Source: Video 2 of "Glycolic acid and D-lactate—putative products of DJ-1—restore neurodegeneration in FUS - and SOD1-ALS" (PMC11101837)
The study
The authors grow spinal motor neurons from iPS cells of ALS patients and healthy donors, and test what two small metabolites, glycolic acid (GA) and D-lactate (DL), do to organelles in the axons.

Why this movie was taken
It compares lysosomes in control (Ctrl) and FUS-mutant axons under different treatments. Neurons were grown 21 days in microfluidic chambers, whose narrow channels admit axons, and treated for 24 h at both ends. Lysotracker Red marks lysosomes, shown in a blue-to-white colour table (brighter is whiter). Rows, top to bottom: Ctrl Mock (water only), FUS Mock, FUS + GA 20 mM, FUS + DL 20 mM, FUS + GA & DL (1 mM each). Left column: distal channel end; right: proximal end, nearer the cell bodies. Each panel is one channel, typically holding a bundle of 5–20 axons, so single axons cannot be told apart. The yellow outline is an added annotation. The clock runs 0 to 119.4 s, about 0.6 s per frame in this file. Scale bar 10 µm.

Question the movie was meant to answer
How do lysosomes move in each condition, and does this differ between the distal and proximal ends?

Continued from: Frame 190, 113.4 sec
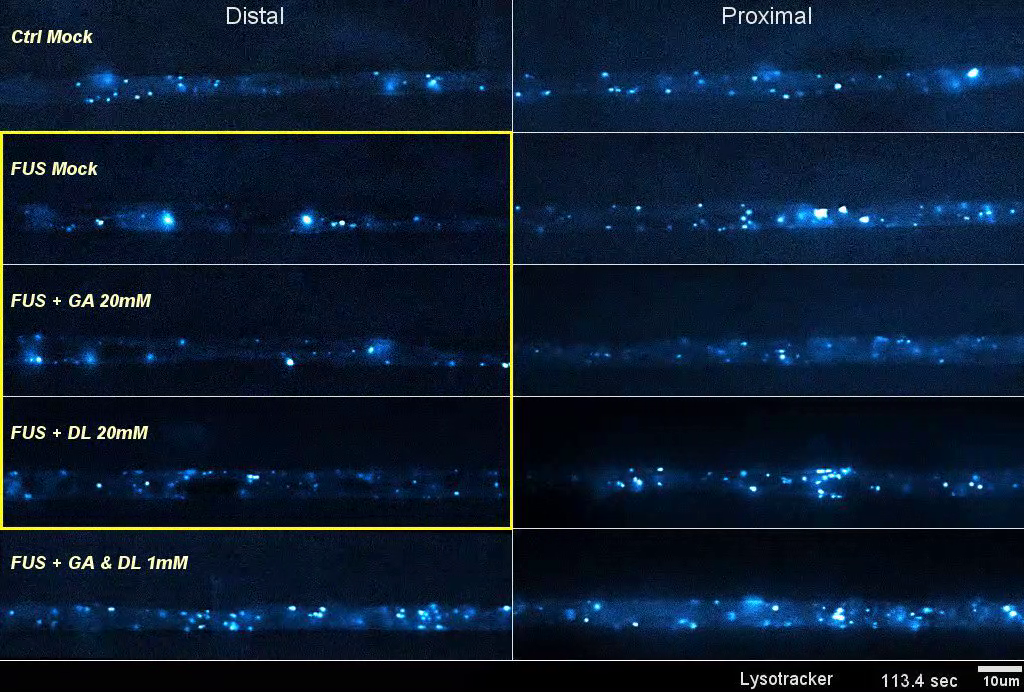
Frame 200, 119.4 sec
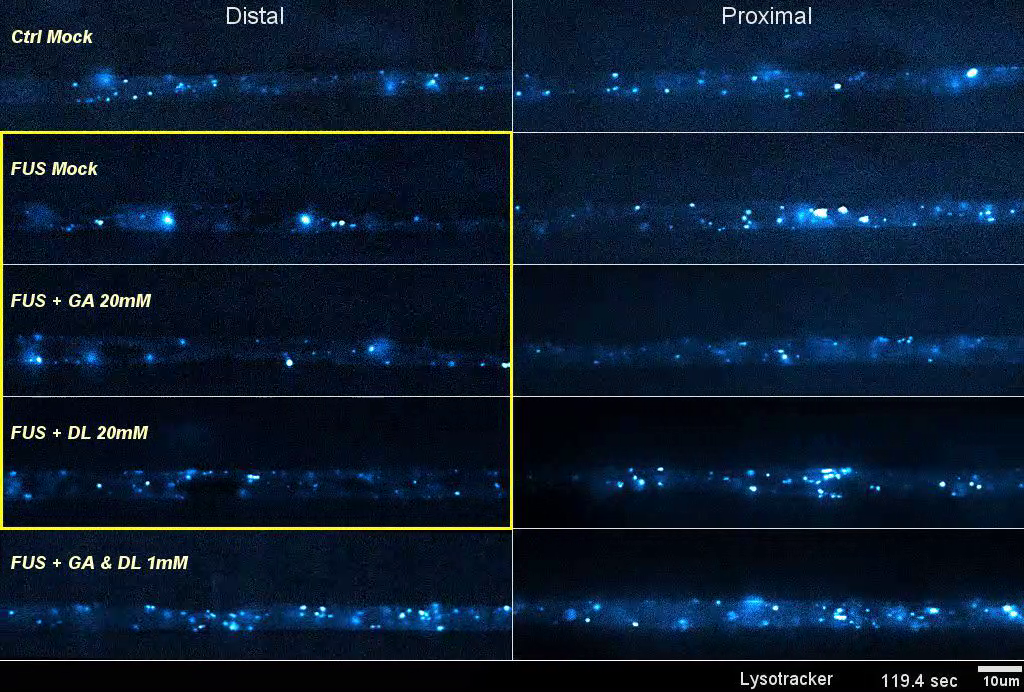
One distal lysosome in the combination bundle finishes a long journey. It runs about 8 µm in the last 5 s, near 1.6 µm/s; since entering at about 76 s it has travelled more than 30 µm in steps, pausing between motor-driven runs. Distal FUS Mock and DL lysosomes end parked, and the distal GA body blurs again in place.

Untreated FUS axons near the cell bodies are still fast: in Mock, three lysosomes move about 8–9 µm each. Under GA, one stays put until about 116.4 s, slides roughly 2 µm, then stops. In proximal control axons, a lysosome moves about 5 µm. A bright spot in the proximal combination bundle grows and elongates, probably because lysosomes drew together or overlapped. Proximal Mock and DL clusters persist.

Over two minutes, every proximal bundle kept motor-driven transport, while distal Mock, GA and DL lysosomes stayed almost immobile. The distal combination bundle moved lysosomes about as much as distal control, in long runs mostly toward one end. In these channels the combination, but neither 20 mM treatment alone, goes with distal movement. With one channel per condition and unequal axon numbers, only many channels could settle how reproducible that is.

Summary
Lysosomes retain Lysotracker because ATP-driven pumps keep them acidic. In axons generally, kinesin carries them outward and dynein carries them back along microtubules. In this movie most lysosomes were parked in every bundle, and a minority made stop-and-go runs at about 0.5–2 µm/s. Control axons moved them at both ends; one proximal lysosome travelled more than 50 µm from about 22 to 64 s, passing a large stationary body without docking. FUS axons near the cell bodies also made long runs: about 16 µm in Mock at 33–44 s, 22 µm under GA at 64–76 s, 9 µm under DL at 12–22 s and 12 µm with the combination at 16–26 s. Clusters in proximal Mock and DL axons persisted throughout. Distal FUS Mock, GA and DL lysosomes held almost the same arrangement from 0 to 119.4 s, apart from one short Mock slide in the first 7 s and slow creeping of a few faint organelles. Distal combination lysosomes ran repeatedly, including 17 µm at 17–26 s, 11 µm at 68–78 s and more than 30 µm in steps from 76 s to the end.

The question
For these channels the movie gives a clear answer. When lysosomes are followed over 5 s stretches, the share displaced by more than 1 µm is about 18% in distal control, 1% in FUS Mock, 2% with GA, 0.2% with DL and 17% with the combination. Proximally it is 9–22% in every condition. FUS lysosomes therefore move normally or nearly so near the cell bodies but are arrested distally, as reported before for FUS motor neurons (PMC5780468). GA or DL alone at 20 mM leaves that arrest in place, while the combination at 1 mM each goes with control-like distal movement. Crowding alone does not explain this, because the distal DL bundle is also rich in puncta yet static. One channel per condition cannot establish how large or reproducible the rescue is. Combination runs go mostly toward one end. The group's published convention places the cell bodies to the right (PMC6233479), which would make them retrograde, but this movie does not state the orientation, and controls in two other movies of the study run mostly the other way. Motor type stays open.

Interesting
Arrested distal FUS lysosomes still hold Lysotracker for two minutes. Their pumps, or slow proton leak, keep them acidic, so total ATP loss seems unlikely. A partial energy shortage remains possible: in another movie of this study, control axons given oligomycin A, which blocks mitochondrial ATP synthesis, also show labelled but nearly motionless distal lysosomes. Motor engagement, tracks or tethering are alternatives. Confidence is moderate. Distal ATP sensors, a ratiometric pH probe and labelled microtubules would test this.

Proximal FUS Mock and DL clusters stay fixed while lysosomes elsewhere in the bundle run, some of them up to the cluster's edge. They could be local traps, such as swellings, or ordinary resting sites. The persistence is clear but its meaning is uncertain, and control also has a stationary proximal body that traffic passes. Sparse labelling of single axons followed by electron microscopy of the same sites would show whether traffic passes through the clusters.

One distal GA body is compact until about 42 s, diffuse for the next minute, briefly compact again near 114 s and blurred at the end, always at one site. It may be an organelle loosely caged in a swelling, free to wobble but not transported. Confidence is low, since focus change could explain it. Nearby, a faint organelle creeps about 7 µm out and back at 0.1–0.2 µm/s, far below the speed of the runs. Fast volumetric imaging with a membrane marker would decide whether such organelles are caged or slowly dragged.

